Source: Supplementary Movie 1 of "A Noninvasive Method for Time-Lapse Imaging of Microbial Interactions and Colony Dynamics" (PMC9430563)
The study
The authors present BacLive, a way to film living bacterial colonies by confocal microscopy from below, through the agar of a closed glass-bottomed dish, with an ImageJ macro that trims the large image stacks and corrects for the shrinking agar.

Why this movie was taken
It is an example of filming two species growing near each other. Pectobacterium carotovorum, a plant pathogen, carries GFP (green); Bacillus amyloliquefaciens FZB42, a plant-beneficial bacterium, carries CFP (cyan). Grey is transmitted light. They were spotted 0.5 cm apart on LB agar and kept at 28 °C. This is a single 2D view of the area between the colonies, 25× water-immersion objective, described as covering 18 to 36 h of the interaction. The paper gives a usual interval of 30 min, but 48 frames at that interval would be about 23.5 h, so the exact timing is uncertain. No clock or scale bar is visible in the first and last frames.

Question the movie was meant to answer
How do the edges of the two colonies, and the space between them, behave over time?

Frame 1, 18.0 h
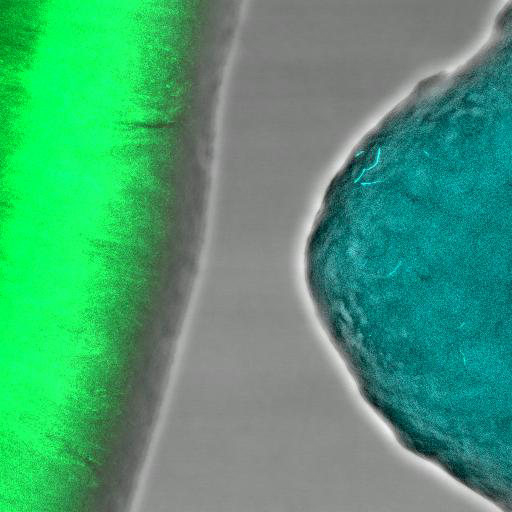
Two bacterial colonies are expanding toward each other over agar, with only a narrow strip of apparently uncolonised medium left between them. Colonies usually spread as cells near the margin divide on fresh nutrients and push outward, while both species deplete food and release products into the shared agar. Pectobacterium carotovorum attacks plants with secreted wall-degrading enzymes. B. amyloliquefaciens FZB42 builds matrix and, in other work, makes surfactin and antibacterials such as difficidin and bacilysin. The movie asks whether the fronts advance, stall, merge or overrun one another.

The P. carotovorum front is smooth and gently curved. Its GFP is strongest well behind the margin and fades to almost nothing at the rim, which transmitted light still shows as colony. The rim is probably thinner, though lower GFP per cell or a tilted focal plane could look the same. Dark streaks running toward the edge may mark gaps or folds between packed groups of cells.

B. amyloliquefaciens bulges toward its neighbour as a lobe with a steep, uneven margin, suggesting a thick, cohesive edge. CFP is fairly even, except for a few very bright threads, probably cell chains expressing more reporter. Neither front shows obvious damage, and one frame cannot reveal inhibition.

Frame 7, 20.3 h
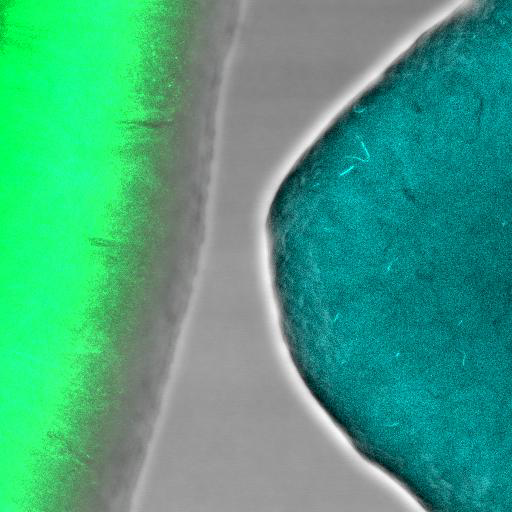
The colonies are now behaving differently: B. amyloliquefaciens advances steadily while the P. carotovorum front stays almost where it was, so the Bacillus alone has closed about two-fifths of the narrowest gap. Its interior CFP-bright threads barely move, and the group that lay at the margin is left well behind it. In this focal layer, expansion therefore seems to come mostly from growth or spreading near the edge rather than from the whole colony sliding forward. Extracellular matrix and surfactin, which help B. subtilis colonies expand (PMC5374384), probably contribute, though neither is visible. The margin also becomes smoother as its notches fill in.

P. carotovorum holds its rim, but its GFP changes in opposite ways inside and outside. The deep interior brightens, which could mean more cells, more reporter per cell or a thickening colony; saturation prevents measuring how much. Meanwhile the outer edge of the bright zone already draws back a little along the whole front, so the colony's outer belt is losing signal well before contact. The front also stalls where the gap is wide, so diffusible antibacterials, nutrient depletion and an intrinsic slowdown all remain possible. Without a colony grown alone, the movie cannot separate them.

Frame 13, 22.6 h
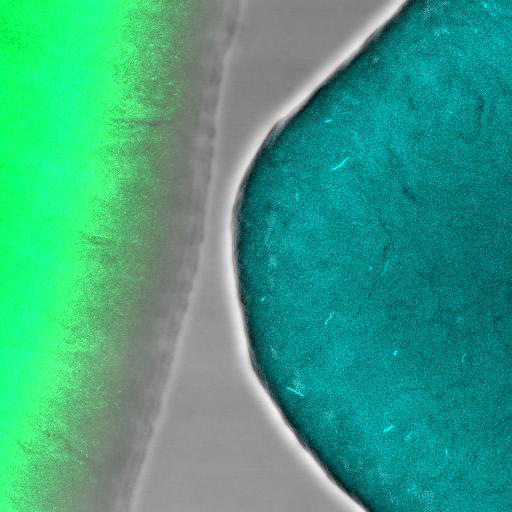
B. amyloliquefaciens keeps advancing at a nearly constant pace, so the narrowest gap has halved again without contact. Coming this close to P. carotovorum has not slowed it, which argues against strong short-range inhibition or local nutrient exhaustion. Its flanks move out as fast as its tip, so the whole lobe broadens evenly.

CFP-bright threads deep inside stay put, while those nearer the margin drift outward and one just behind it travels with the front. This refines the earlier picture: a peripheral belt is growing and being pushed or spread outward. Some threads fade and others appear, probably as cell chains enter or leave focus or change expression.

P. carotovorum still holds its rim, but its brightest GFP zone withdraws faster along the whole front, and interior brightening has levelled off. The dimming belt also becomes more translucent, letting through clearly more transmitted light while the bare agar does not brighten. Loss of reporter alone would not do that, so thinning, flattening or a change in the cells themselves is more likely; a focus shift as the agar shrinks could add to it. Killing is not shown, and dimmer GFP persists near the rim.

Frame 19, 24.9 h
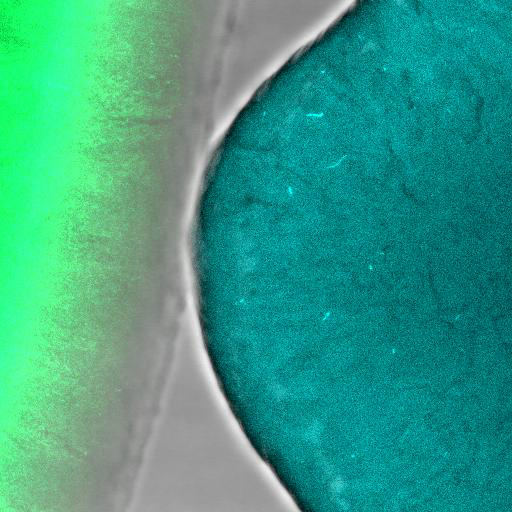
B. amyloliquefaciens has now reached P. carotovorum and pushed into its rim. The tip first meets the rim at about 23.7 h, and contact then spreads along the border because the lobe's flanks advance at least as fast as its tip. The tip moves past the rim's former line without an obvious halt, so P. carotovorum offers no effective barrier yet. It may be growing over or under the thin rim, or compressing it. Dark streaks farther inside P. carotovorum stay in place, arguing against displacement of the whole colony. No mixing is apparent, but the rim's weak GFP would make overlap hard to detect.

The bright GFP zone keeps withdrawing along the whole front, including far from contact. As this began before contact, touch alone cannot explain it; diffusible factors, ageing, nutrient loss or focus shift still could.

In B. amyloliquefaciens, a CFP-bright cell group near the margin drifts outward while deeper ones hardly move, again supporting expansion by the peripheral belt.

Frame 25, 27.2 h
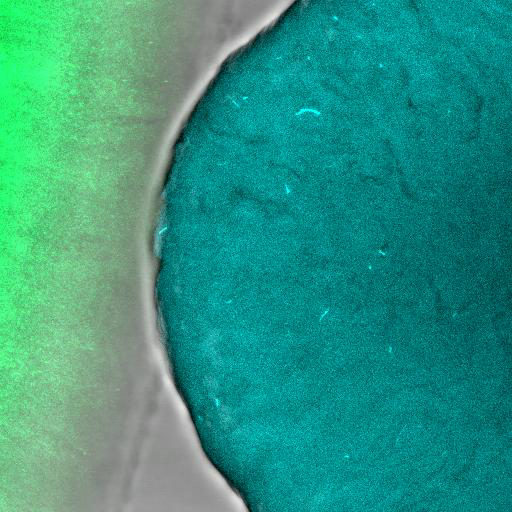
B. amyloliquefaciens keeps invading the territory of P. carotovorum, roughly doubling the length of shared border. Its tip advances at a steady pace, comparable to its flanks over open agar, so neither the neighbour's cells nor their products visibly slow it.

P. carotovorum's old rim disappears where the lobe passes but stays nearly fixed elsewhere, and a dark streak just ahead of the lobe barely moves. With no GFP-bright ridge building up at the border, strong compression looks less likely; growth over or under a thin rim fits better, although weak rim GFP could hide a pile-up. The Bacillus margin becomes scalloped along the contact, with a faint fringe and a CFP-bright cell group at the tip, perhaps from uneven local resistance.

P. carotovorum's brightest GFP zone shrinks further, also away from contact, while dimmer signal persists, so killing remains unproven. In the Bacillus interior, one CFP-bright chain bows into an arc while barely shifting, possibly buckling as it grows.

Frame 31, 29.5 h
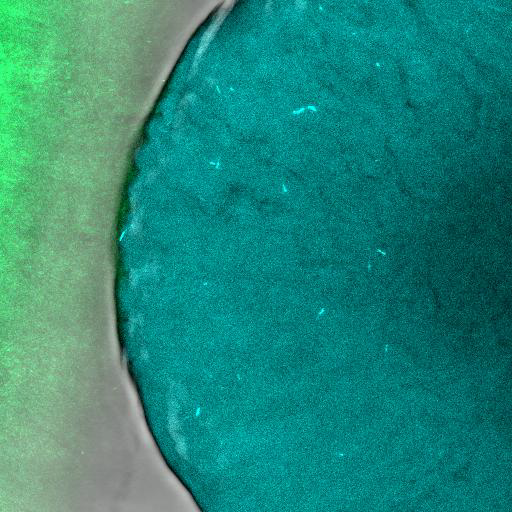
B. amyloliquefaciens keeps taking ground at much the same pace, but P. carotovorum cells now appear to be caught at its leading edge. From about 28.3 h a thin GFP-positive strip shows within the lobe's dark, steep margin along the contact and lengthens; it is not evident where the lobe crosses open agar. So far the strip is only about as bright as the P. carotovorum sheet just ahead, so it shows cells sharing the margin with the Bacillus, not yet a clear pile-up in this plane. The invader may be starting to heap rim cells against its steep front, or riding over or under them, and a 2D view cannot separate these.

The CFP edge becomes more scalloped on contact. Pale patches spread just behind it, including on the flanks, perhaps folds, trapped material or pockets with few CFP cells.

P. carotovorum's bright GFP zone shrinks further, still without proof of killing. In the Bacillus interior the arched chain kinks and looks segmented, consistent with buckling or breaking, while the deepest region darkens, perhaps because the colony thickens or older cells make less CFP.

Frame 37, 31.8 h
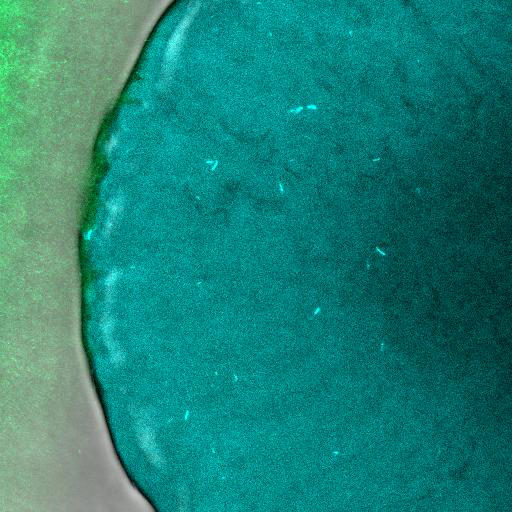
B. amyloliquefaciens continues forward, a little more slowly than before (about a tenth), now with a thicker layer of P. carotovorum signal at its leading edge. The GFP strip widens, most on the upper side of the contact, and becomes roughly one and a half times as bright there and at the tip as the P. carotovorum sheet just ahead; small GFP pockets indent the scalloped CFP margin. Because the strip keeps up with the front and grows, the invader is probably sweeping up or heaping rim cells; growth or higher reporter expression there could add to it. The slowing is similar around the lobe, including the lower flank where little neighbour signal has collected, so the strip is unlikely to be its main cause.

CFP-bright groups show graded expansion: the tip group travels with the front, one near the lower flank drifts about a quarter as far, and deep ones hardly move. The pale patches merge into bands that follow the margin and leave that flank group behind. They therefore more likely reflect edge shape, thickness or the light it refracts than trapped material.

The gap in the arched chain widens, from breakage or loss of focus. P. carotovorum's bright GFP zone shrinks further, killing still unproven.

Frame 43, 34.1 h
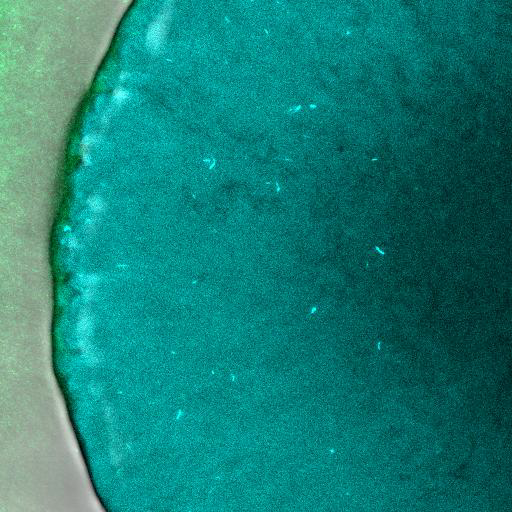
B. amyloliquefaciens still pushes into P. carotovorum but is now slowing, by about a sixth over this interval, with the clearest drop after about 33 h. The lobe slows on every side. Its lower flank, where the GFP strip is thinnest, keeps slightly more speed than the tip, but the upper flank, which also carries the strip, does not lag behind it. Contact may therefore cost a little speed, while dwindling nutrients, drying agar or colony ageing would better explain a slowdown all round; the movie cannot choose between them.

The boundary becomes more intricate. GFP signal extends farther down the contact, where small pockets separate short CFP lobes. P. carotovorum cells are probably being caught in recesses of an unevenly advancing edge, though a 2D view cannot distinguish true mixing from overlap in depth.

The tip's CFP-bright group, which had travelled with the front, now moves only about three-quarters as far and drops back. The lower-flank group still moves about a quarter as far, and deep groups barely move, so cells slow as the expanding belt leaves them behind.

P. carotovorum's bright GFP zone has almost gone from view, but dimmer signal persists, so killing remains unproven. The dark Bacillus interior spreads outward, perhaps through thickening or ageing.

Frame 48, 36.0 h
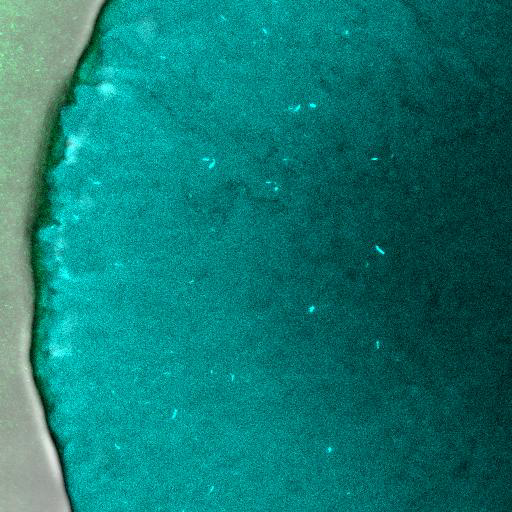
B. amyloliquefaciens is still overrunning P. carotovorum's side, so no stalemate has formed by the end of the movie, but it advances at only about three-fifths of its fastest pace. The whole lobe has slowed. Measured outward from the edge, the lower flank, where less neighbour signal has collected, gains only about a fifth on the tip and the upper flank less. This allows a small cost of pushing through P. carotovorum cells, but a general cause such as falling nutrients or ageing fits the shared slowdown better.

The GFP-positive strip keeps up with the front and extends farther along the lower flank, where the once-smooth CFP edge becomes notched. It no longer thickens, and its GFP dims, though it stays brighter than the sheet ahead. That supports neighbour cells being swept up and caught between advancing lobes, with depth overlap still possible. The pale bands behind the margin fade, most completely on the lower flank, so they are probably passing features of edge shape or optics.

Deep CFP-bright groups stay nearly fixed while the dim interior spreads outward, supporting growth or spreading near the margin. P. carotovorum's GFP dims further but persists, and what remains in view is almost as translucent as bare agar was. It has probably thinned and been displaced or covered; killing is not demonstrated.

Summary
Bacterial colonies spread as cells near the margin grow on fresh nutrients, while secreted products diffuse through the shared agar. Here the advance is one-sided. From 18.0 h B. amyloliquefaciens moves out as a lobe while the P. carotovorum rim stays almost still. Contact begins at about 23.7 h, and by 27.2 h the lobe is well past the old rim. From about 28.3 h a GFP-positive strip appears at its leading edge, brighter than the sheet ahead by 31.8 h, and the edge becomes scalloped and notched. The lobe keeps a similar pace on all sides until about 30 h, then slows all round to roughly three-fifths of its peak by 36.0 h. CFP-bright cells deep inside barely move while those near the margin drift outward, so a peripheral belt probably drives expansion, perhaps helped by matrix and surfactin, neither visible here. P. carotovorum's interior first brightens, but its bright zone retreats from the outside from the first hours, and the colony becomes translucent. The hours assume an 18–36 h span; the clock in the companion 3D movies of the same field implies 30 min per frame and 23.5 h in all, so real intervals are probably about 1.3 times longer.

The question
The movie answers this clearly for movement in this plane and only partly for mechanism. The B. amyloliquefaciens edge crosses the space and enters its neighbour's territory, while the P. carotovorum edge stalls (18.0 and 22.6 h). No lasting empty zone forms: the narrowest gap closes at about 23.7 h and the border then lengthens (27.2 h). The contact edge becomes irregular and GFP-lined (31.8 and 36.0 h), with late slowing but no standstill. This 2D view does not show whether the invader goes over, under or through the rim; the companion 3D rendering shows P. carotovorum raised as a ridge against the Bacillus front, which favours heaping without excluding cells left underneath. Neither shows whether P. carotovorum dies or what each colony would do alone.

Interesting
1. The invading front may sweep up P. carotovorum cells: the GFP strip travels with it, becomes brighter than the sheet ahead and notches the CFP edge (31.8 and 36.0 h). The strip is clear, and the 3D ridge makes sweeping or heaping likely, though raised GFP expression could contribute. Slowing affects the whole lobe, so the strip is probably not its main cause. Photoconverted rim cells would test sweeping, and heat-killed neighbours would show whether the strip slows the front.

2. P. carotovorum loses bright GFP along its whole front, starting before contact (20.3 and 22.6 h), and transmits ever more light until it is nearly as clear as agar. Dimming and clearing together argue against reporter loss alone and favour thinning, flattening or lysis; the 3D rendering also shows its GFP-positive interior losing height. The cause is uncertain. A related B. amyloliquefaciens strain inhibits P. carotovorum on LB agar (PMC6616379), but ageing and nutrient loss remain possible. Solo colonies, mutants lacking difficidin and bacilysin (antibacterials of FZB42, PMC4534799), a viability stain and refocused z-stacks would separate these.

3. A few CFP-bright Bacillus cells stand out, and one arched chain (27.2 h) becomes two separate segments (29.5 h), then compact spots (36.0 h). It could be breaking up, lysing, sporulating or tilting out of plane. I am fairly sure of the shape change and unsure of the cause. Membrane dye, sporulation reporters and z-stacks would help.

